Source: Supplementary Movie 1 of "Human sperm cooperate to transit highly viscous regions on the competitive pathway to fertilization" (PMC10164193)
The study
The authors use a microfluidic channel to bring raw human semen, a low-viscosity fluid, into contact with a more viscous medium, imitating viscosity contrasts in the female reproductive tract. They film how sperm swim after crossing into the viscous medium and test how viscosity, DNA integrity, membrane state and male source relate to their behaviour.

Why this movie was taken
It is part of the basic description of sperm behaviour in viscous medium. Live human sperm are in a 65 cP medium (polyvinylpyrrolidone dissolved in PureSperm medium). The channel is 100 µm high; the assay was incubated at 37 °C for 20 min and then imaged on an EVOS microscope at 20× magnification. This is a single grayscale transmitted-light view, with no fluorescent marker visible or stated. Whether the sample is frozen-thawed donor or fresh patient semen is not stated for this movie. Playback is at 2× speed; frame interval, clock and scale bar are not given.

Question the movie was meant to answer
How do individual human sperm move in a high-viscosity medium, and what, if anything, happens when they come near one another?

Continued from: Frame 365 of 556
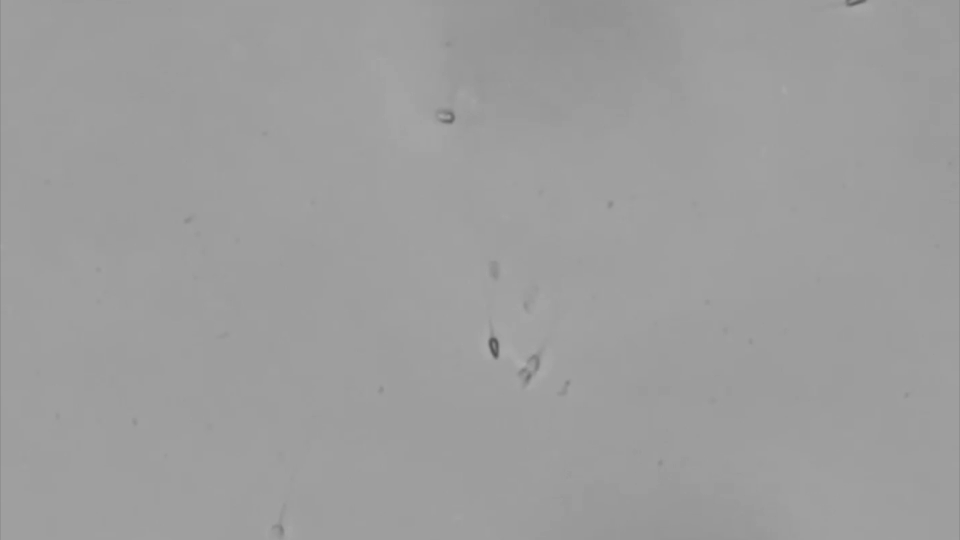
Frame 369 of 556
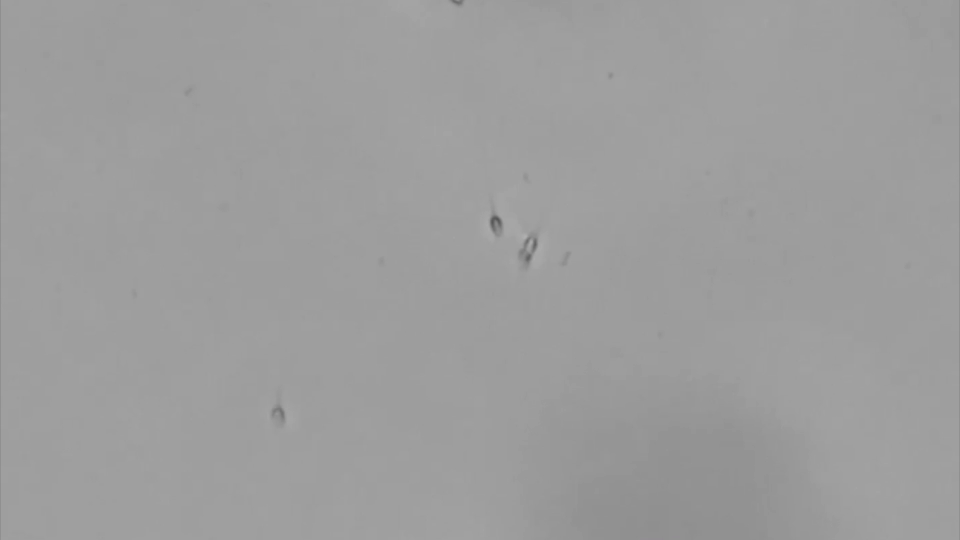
The sperm pair stays coupled and its solitary neighbour stays separate, at about two head lengths, so approach has still not become a third-cell contact. Nearly all of the apparent travel is a field shift that also carries the stationary specks, and the faint copies are blended views. Against those specks, the pair and neighbour each advance only about a third to half a head length, and any narrowing of their gap is too small to trust.

The paired heads lie more nearly in line than before, with the trailing head still overlapping the leader. This probably reflects yaw from the flagellar beat, with a weak adhesion or close-tail flow letting the heads pivot without parting. Motion blur and refocusing make their shading unreliable as a sign of rolling.

The two more distant lone sperm advance somewhat farther than the pair, so pairing again shows no general speed advantage.

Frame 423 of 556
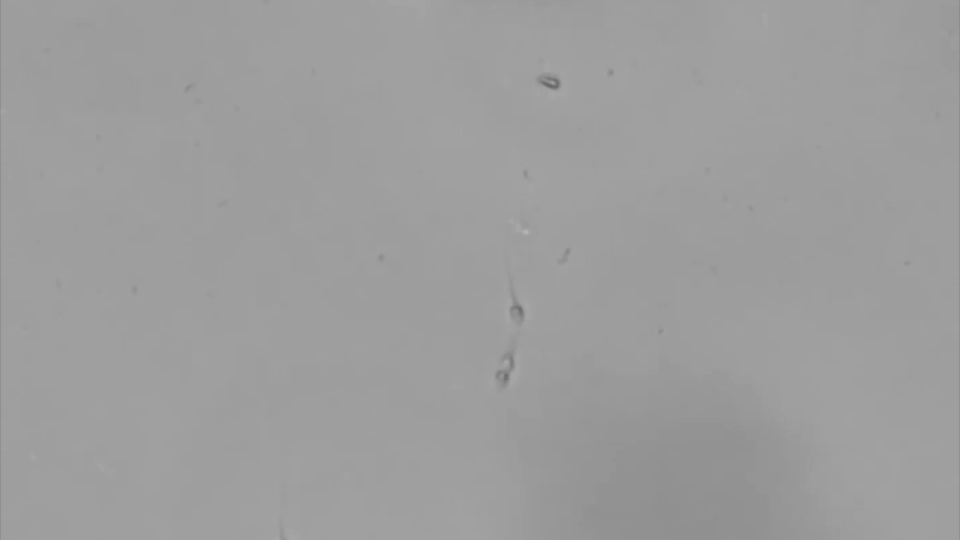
The sperm pair crosses in front of its solitary neighbour and stays a pair, so this close encounter does not recruit a third cell. Against stationary specks, the pair advances between five and six head lengths and the neighbour just over four. Their heads come closest midway, with only a small gap visible, then draw apart as the faster pair pulls ahead, leaving the neighbour following almost directly behind. The neighbour's head probably passes over or near the pair's tails, so tail contact is possible, but it produces no visible capture. Crossing angle and speed mismatch may have left too little time for adhesion or flow coupling.

The pair starts rolling again as the neighbour comes alongside; the timing may be chance. Both heads darken together with the leader on one side, turn pale, then darken again with the leader on the other side, as half a turn of one joined body would produce. The neighbour is dark when they are pale, so it rolls independently.

The distant lone sperm slightly outpaces the pair before leaving, so pairing still confers no clear speed advantage. The newcomer swims along a curve, turning sideways alone.

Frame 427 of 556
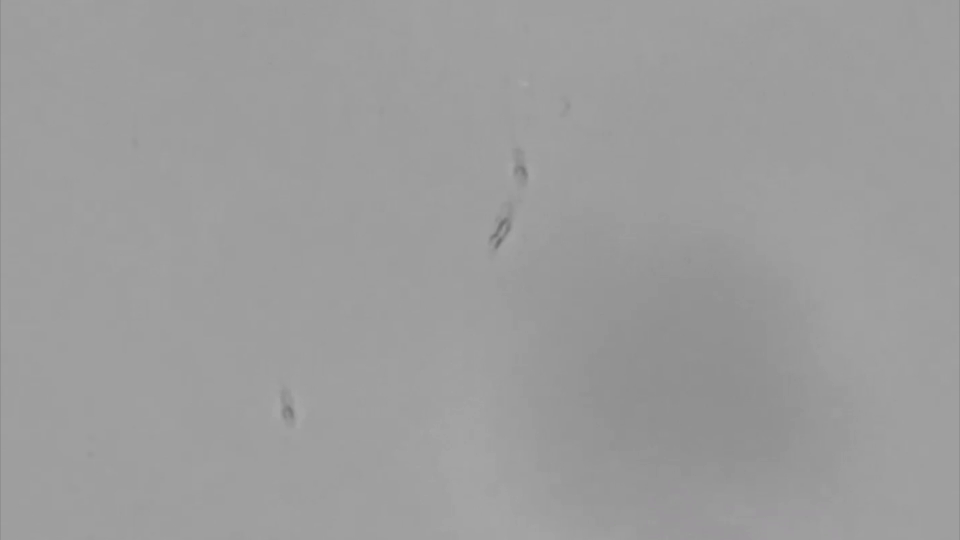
The sperm pair remains coupled while the view is moved to follow it, so this short interval adds persistence rather than a new behaviour. Every cell is carried the same way by seven or so head lengths, together with the bright particle and debris, and the doubled heads midway are blended positions, not recruits. Against that debris, the pair advances a little over half a head length and the neighbour behind it about half, with their gap essentially unchanged. The neighbour is therefore still following rather than being captured, which fits the earlier failed encounter.

The paired heads end as a narrower, more tilted outline with no visible separation. This is probably yaw or partial roll of the two heads together, as a flexible head-neck bond would permit, but blur and refocusing make the cause uncertain.

The lone sperm reappearing to one side is probably the one that had just left, its tail still visible at the edge. The curving newcomer is lost from view only because the field moved.

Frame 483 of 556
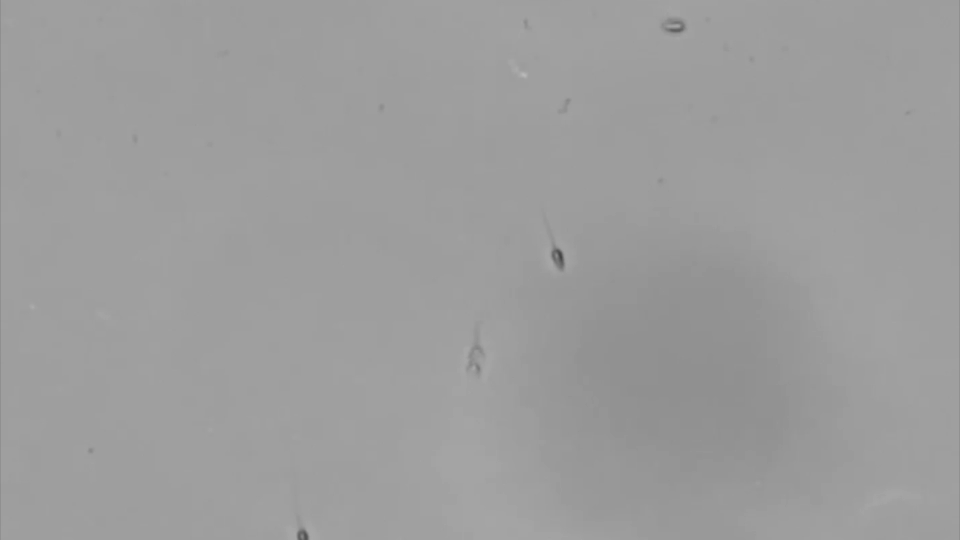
The sperm pair stays coupled and leaves its solitary neighbour behind, so the neighbour's position behind the pair was a passing alignment rather than the start of a three-cell group. Against stationary specks, the pair advances between five and six head lengths and the neighbour about four. Their headings also diverge, so the gap roughly doubles. Any attraction from tail-driven flow was too weak or too brief to hold a slower cell on a crossing path.

The paired heads darken together three times in steady focus, and the leading head takes alternate sides of its partner each time, so the pair most likely completes a whole turn as one body. The neighbour darkens only once in between, on its own rhythm. A head-neck bond firm enough to carry both heads round together explains this best, though flow between close tails could help.

The distant lone sperm covers nearly the same distance as the pair, so pairing again brings no clear speed gain. A sperm head enters travelling sideways, possibly the curving newcomer, and is still far from the others.

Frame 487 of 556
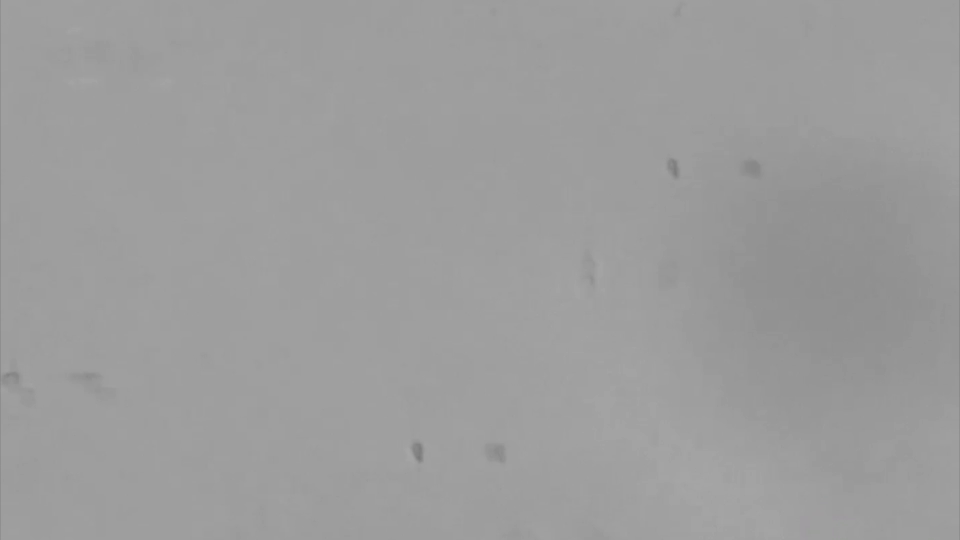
The sperm pair stays coupled and shows no new behaviour, because nearly all the travel here comes from the view being moved. The pair, its solitary former neighbour, the distant lone sperm and a debris speck are all carried the same way by several head lengths, and the second copy of each cell is a blended position, not a recruit.

Against that speck, the cells advance by no more than about half a head length. The distant lone sperm perhaps gains slightly, but blur makes this too weak to rank their speeds. The gap between pair and former neighbour is essentially unchanged, so the slower cell has neither caught up nor been drawn back.

The paired heads remain one elongated outline, as a head-neck bond would maintain, but the tails are lost in blur, so rolling and beating cannot be judged. A blurred two-part object has come into view at the edge; it could be another pair, one blended sperm or debris. The sideways-travelling sperm is no longer visible only because the view moved.

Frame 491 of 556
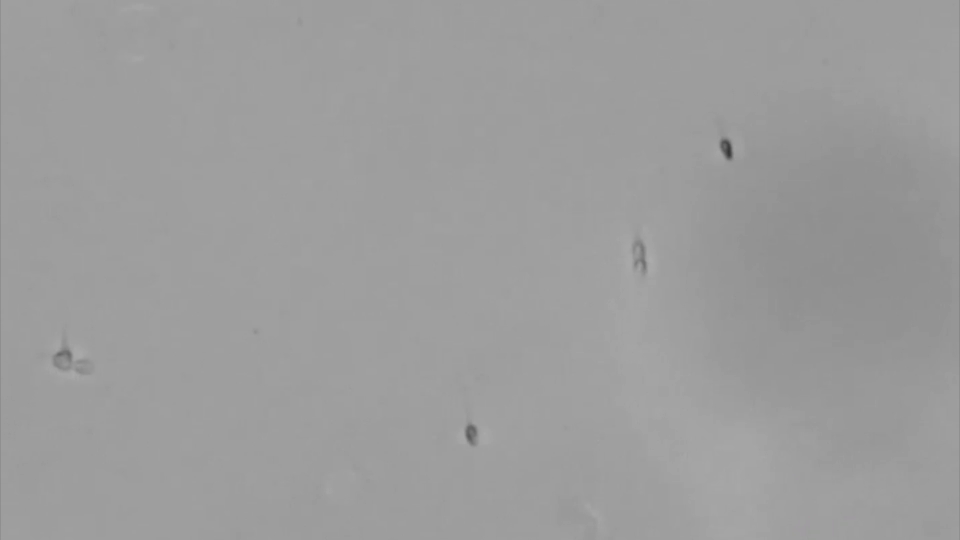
The sperm pair remains coupled, and the blurred two-part object at the edge now proves to be two sperm heads touching or overlapping. One head carries a tail trailing back, as in the other cells here, while the paler second head lies nearly at right angles beside it, and a faint strand on the far side of the first may be its tail. This could be a new encounter at an early, unaligned stage, like the angled contact before the first pair aligned, or two cells crossing in projection. Only sustained shared travel would show coupling.

In the established pair, two pale, rimmed heads still overlap in tandem while both nearby lone sperm are dark. This fits the pair's shared roll phase, although a slight depth difference could contribute. Nearly all the common displacement is the view settling and refocusing. The former neighbour's gap is essentially unchanged, and any advance by the pair is too small to rank its speed.

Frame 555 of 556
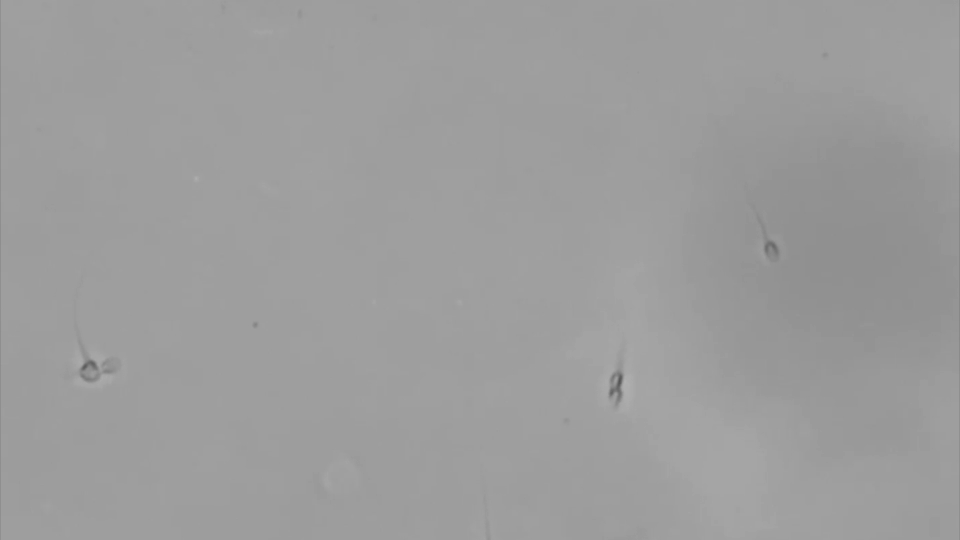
The newly seen two-headed group holds together without aligning, which supports coupling over two cells crossing in projection. The paler head wags up and down about the contact again and again, by some 15 to 25 degrees, so at least one flagellum is probably beating. On top of this wagging it turns slowly from below its partner's side to just above it. Its narrow end points at the partner, with a faint strand on the far side, so the joint is probably the pale cell's neck lying against the other head. Against a stationary speck the heads drift together by only about one and a half head lengths, obliquely to both headings. That fits two flagella pushing at nearly right angles and partly wasting each other's thrust, although weak motility in either cell could also explain the slowness. Sticking together and aligning therefore seem to be separate steps.

The established pair advances about six head lengths in tandem. Its heads darken together twice, with the leader on opposite sides of its partner, so the joined body is still rolling. The former neighbour's first dark phase is ending as the pair darkens; the next nearly coincides, so matching shades at one moment do not prove coupling. That neighbour covers about five head lengths and falls farther away. The other lone sperm nearly matches the pair's rate before leaving, so pairing brings cohesion here without a clear general speed advantage.

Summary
Each human sperm is driven by dynein-powered bending of its flagellum. In a 65 cP medium it moves only while its tail pushes, so inertia cannot carry cells together. No clock is given, so times are frame numbers. Sperm begin separate (frame 1) and swim head-first, many of them probably rolling, at differing speeds; at least one stays immotile. Two converging sperm meet at an angle (41–44). Their heads then lie side by side, change lead and slide across one another (71–96) before settling into a head-to-neck tandem (from about 99), which persists until the recording changes scene around frame 177.

After that cut, a tandem pair, probably different cells, stays together through frame 555. It mostly rolls as one body, but pauses its roll and only rocks from about 271 to 384. Other approaches fail: two neighbours cross and separate (177–215), and a lone sperm nears the pair, follows briefly and falls behind (291–555). A misaligned two-headed group (491–555) holds together, wagging at its joint, but barely progresses. Weak adhesion, perhaps helped by tail-driven flow, probably maintains these contacts.

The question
The movie answers partly. It shows clearly that sperm progress individually at 65 cP, mostly along straight or gently curved paths with occasional sharp turns (1–31, 177–291), and that neighbours can join and swim as a unit. Frames 31–139 show approach, contact and alignment; 139–173 and 215–555 show persistence. Encounters do not always bind: 177–215 and 365–483 show neighbours passing without joining. Pairs outpace some lone sperm and trail others, so no general speed advantage is evident. In bull sperm, PVP medium gave only rare, transient pairings (PMC5466690), so lasting pairs in this PVP medium are not what viscosity alone would lead one to expect. With no low-viscosity comparison, few encounters and poorly resolved tails, the movie cannot show that viscosity causes pairing, how common it is, or whether adhesion or flow holds cells together.

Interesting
1. Once in tandem, paired heads darken together (99–173, 177–270, 384–555), and in the second pair the leading head appears on alternate sides from one dark phase to the next. This is expected if the two cells roll as one body. Confidence is fairly high for shared rolling and low for how stiff the bond is. The long pause (271–384), while a neighbour kept rolling, shows that progress and cohesion do not require rolling; its cause is unknown. High-speed imaging with head and tail labels could measure roll and beat phase; gentle shear or optical tweezers could test the bond.

2. Sticking and aligning may be separate steps. The first pair touched, showed unmatched shades while side by side, and only later aligned and rolled together (41–139), whereas the late group stays misaligned and slow although it keeps wagging (491–555). Confidence is moderate for the sequence in the first pair and low for why the late group is slow, because weak motility could explain it. Tracking many contacts by initial angle, with viability staining, would test this.

3. Near encounters can fail, even when one cell's tail passes at the tip of another's head (192–197) or a head passes over or near a pair's tails (395–423). Crossing angle, speed mismatch or the surfaces that meet may limit capture. Confidence is high that these cells did not join, low about why. Relating approach angle, speed and depth to outcome, while varying viscosity and membrane or acrosome state, could separate these explanations.

